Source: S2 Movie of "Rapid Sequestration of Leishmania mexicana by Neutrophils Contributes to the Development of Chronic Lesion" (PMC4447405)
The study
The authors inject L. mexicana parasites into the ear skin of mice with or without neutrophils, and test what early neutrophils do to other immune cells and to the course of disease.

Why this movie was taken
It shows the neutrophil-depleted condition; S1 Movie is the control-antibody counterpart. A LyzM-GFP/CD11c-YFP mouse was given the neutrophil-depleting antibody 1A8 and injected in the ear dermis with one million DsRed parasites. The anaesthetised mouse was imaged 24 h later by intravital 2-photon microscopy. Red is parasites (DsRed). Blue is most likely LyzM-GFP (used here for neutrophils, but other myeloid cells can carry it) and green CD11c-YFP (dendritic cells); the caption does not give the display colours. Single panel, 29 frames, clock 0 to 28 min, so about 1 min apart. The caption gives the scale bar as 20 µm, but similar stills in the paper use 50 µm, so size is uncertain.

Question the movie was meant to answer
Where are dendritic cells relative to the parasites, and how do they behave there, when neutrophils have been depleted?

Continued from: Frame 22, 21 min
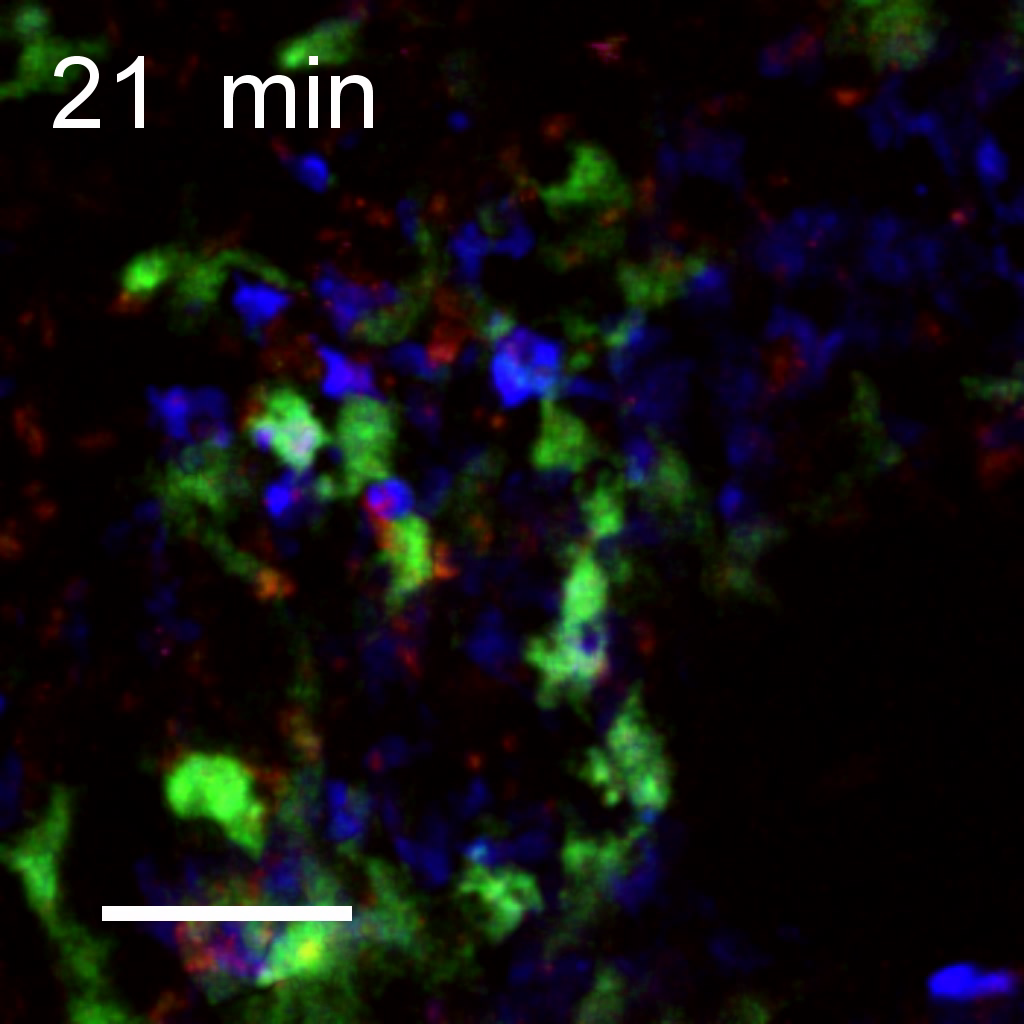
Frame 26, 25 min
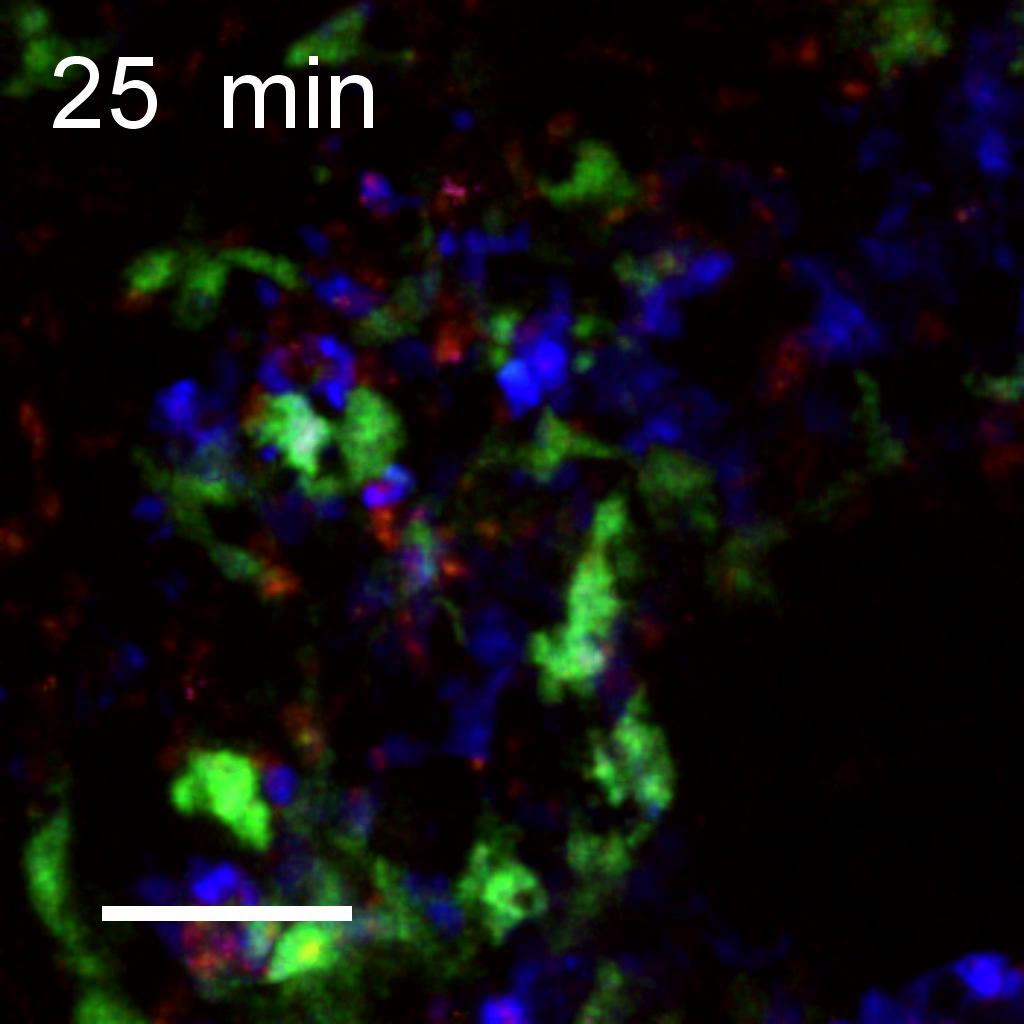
The central dendritic cell, which had kept its place for 21 minutes, now nearly disappears: its bright YFP area falls by more than 80% in steps until only a faint patch overlapped by LyzM-GFP remains. Neighbouring CD11c-YFP cells stay bright, so general loss of focus is unlikely. It may be sliding out of the plane, being covered, or breaking down. Its DsRed patches stay in place, though dimmer, which favours parasites held alongside it over uptake. The LyzM-GFP neighbour stays with the DsRed and flattens.

In the upper cluster, a LyzM-GFP cell probably squeezes between two dendritic cells within a minute, flattens along one, and leaves the gap. Above it, LyzM-GFP signal elongates, then arches around DsRed spots, perhaps engulfing them or simply two cells meeting there.

The compact LyzM-GFP body splits into two lobes, favouring packed cells; the dendritic cell pointing at it retracts its tip and sends thin processes sideways. Farther down, a LyzM-GFP cell docks on the large, lobed dendritic cell and stays, so exchange continues.

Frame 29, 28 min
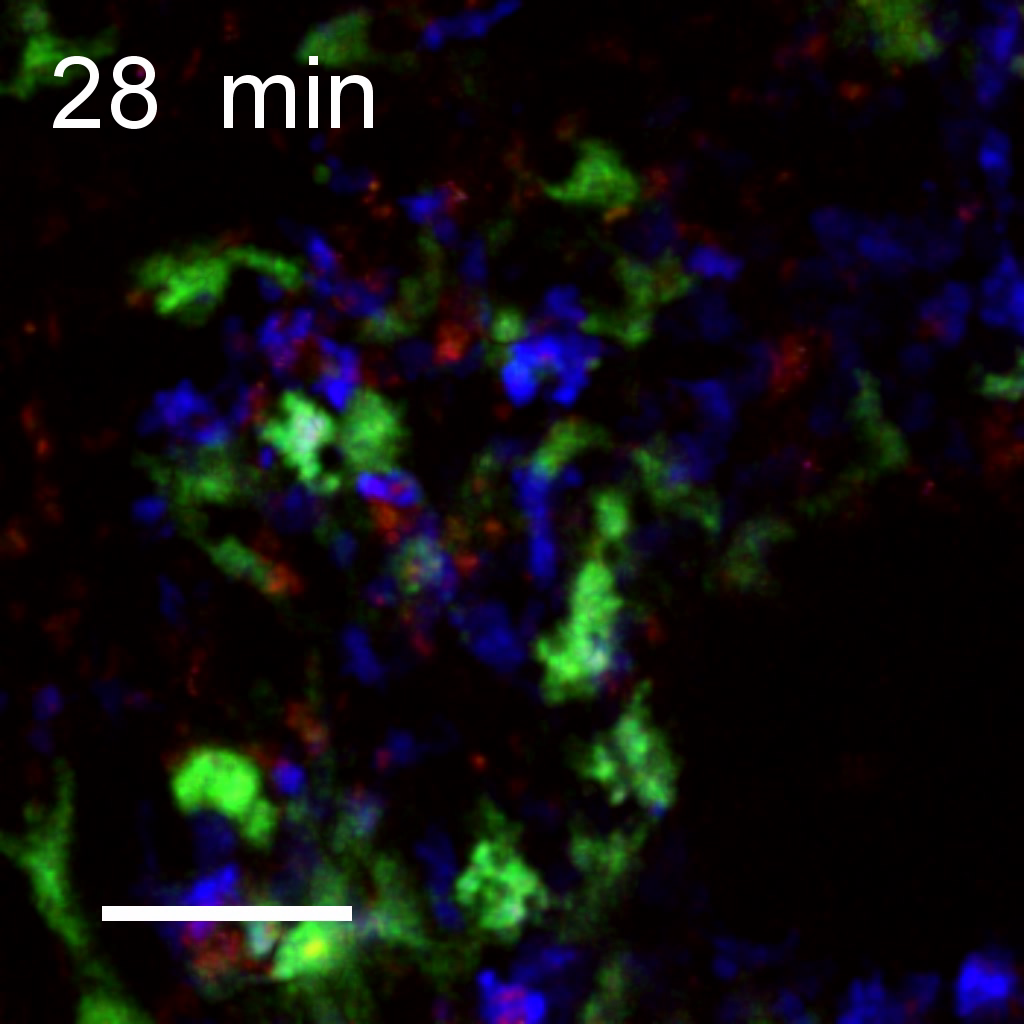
The system ends as it has run throughout: CD11c-YFP cells hold their ground and rework their edges among the parasites, while LyzM-GFP cells keep exchanging around them. A stretched LyzM-GFP cell appears beside the packed LyzM-GFP body and is gone a minute later as that body gains lobes, so it either joined or left the plane. The dendritic cell below contracts into an arc while a LyzM-GFP cell stretches to it, either docking or crawling past. Farther down, the large bright dendritic cell curves around a concavity where LyzM-GFP signal appears.

The faint YFP patch at the former central site becomes rounder, brightens briefly at 27 min and dims again by 28 min, with LyzM-GFP still overlapping it and DsRed beside it. It does not recover, so covering, movement in depth and breakdown all remain possible. The LyzM-GFP arch around DsRed opens into separate bodies, favouring two cells meeting over engulfment.

After 1A8, dendritic cells thus sit beside parasites for many minutes without mass arrival or departure. One movie cannot show whether neutrophil loss caused this.

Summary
One day after infection, *L. mexicana* parasites share the dermis with slow CD11c-YFP cells, mainly dendritic cells, and faster LyzM-GFP cells. From 0 to 28 min, most dendritic cells keep their places among DsRed patches, with no mass arrival or departure, and rework their edges. After allowing for drift, the YFP pattern stays highly similar over 10 min (correlation 0.83, the same as DsRed), while LyzM-GFP drops to 0.41. The upper-left pair splits into fingers and tapers by 4 min. The large bright cell farther down is compact until about 11 min, pushes out a lobe by 20 min and is curved by 28 min. This probably reflects actin-driven probing.

LyzM-GFP cells are amoeboid visitors, moving at roughly 8 to 10 µm/min on a 50 µm bar. They reach parasite and dendritic cell contacts, round up or flatten, and often leave within minutes (docking at 10 to 13 min, leaving by 17, returning by 21). A few stay longer. The central dendritic cell keeps its place and DsRed partners until about 21 min, although its bright YFP area has already halved, then fades to a faint patch by 25 to 28 min while the DsRed remains. Covering, movement in depth and breakdown are not separated. Uptake is never proven. LyzM-GFP cells remaining after 1A8 could be neutrophils, monocytes or macrophages; elsewhere, neutrophils left after anti-Ly6G were newly made, Ly6G-low cells (PMC7265525).

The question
The movie answers this partly. Dendritic cells lie among the parasites, many touching or overlapping DsRed, although some in the same infiltrate show little DsRed. They mostly stay put and probe; the central cell at 0, 4, 13 and 21 min shows the lasting contact best, and 28 min shows its limit. In uninfected skin, dermal dendritic cells crawl at about 3.7 µm/min and stop within minutes of meeting *L. major*, even without neutrophils (PMC2583051). Arrest on parasites would explain the stillness here, but was not tested.

The control-antibody movie S1 looks very different. LyzM-GFP covers about 19% of its field early and 35% late, against 6 to 7% here. Most of its DsRed overlaps LyzM-GFP (52 to 81%, against 16 to 27%), and YFP covers under 1%, against 7 to 9%. This fits effective though incomplete depletion, and parasites meeting more dendritic cells when neutrophils are few. Caution is needed: each is one movie with unknown display settings, and the other control, S3, shows plenty of CD11c-YFP cells, although its depleted partner S4 shows more. In *L. major*, neutrophil depletion instead reduced dendritic cell recruitment (PMC2816696), so the effect may depend on the parasite species or model. Overlap cannot separate uptake from contact or stacking in depth, and detectable DsRed falls by more than half during this movie, so late contacts are undercounted. More mice and counts are needed.

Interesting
1. A round LyzM-GFP body sits in a YFP-poor pocket of one CD11c-YFP cell right of centre. It is bright until about 16 min, then fades by roughly 40% by 22 to 28 min as the surrounding YFP brightens. The dendritic cell may have engulfed a dying myeloid cell; skin dendritic cells do capture infected neutrophils in *L. major* (PMC3280984). Confidence is low, because stacking, departure in depth or replacement between frames is possible. Z-stacks, a pH-sensitive reporter and sorting of YFP cells for neutrophil proteins would test it.

2. A LyzM-GFP body, apparently the same cell, stays against the central DsRed patch in every frame, even after the dendritic cell fades. Holding a parasite may arrest migration. Confidence is moderate for the persistence, since it is small and dim at 16 to 17 min, and low for the cause. Compare the speeds of DsRed-positive and DsRed-negative cells, and of cells meeting beads.

3. Near the top centre, one DsRed body is touched by a LyzM-GFP cell at 0 to 2 min, left bare at 3 to 6, covered again from 7 min and bare by 13 to 15. A DsRed spot close by, possibly the same, is visited at 16 to 19 min and then left. LyzM-GFP cells may inspect parasites in turn without removing them. Confidence is high for the first two visits and low for the third. Follow single parasites in z-stacks with a viability reporter.

4. Beside that spot, LyzM-GFP signal goes from lobes around faint DsRed (13 min) to a compact body (21) and a lobed group (28). This could be small-scale, swarm-like recruitment by monocytes or residual neutrophils. Confidence is moderate for clustering, low for identity. Label Ly6G (with a non-competing detection) and CCR2, and block LTB4 or CCR2.

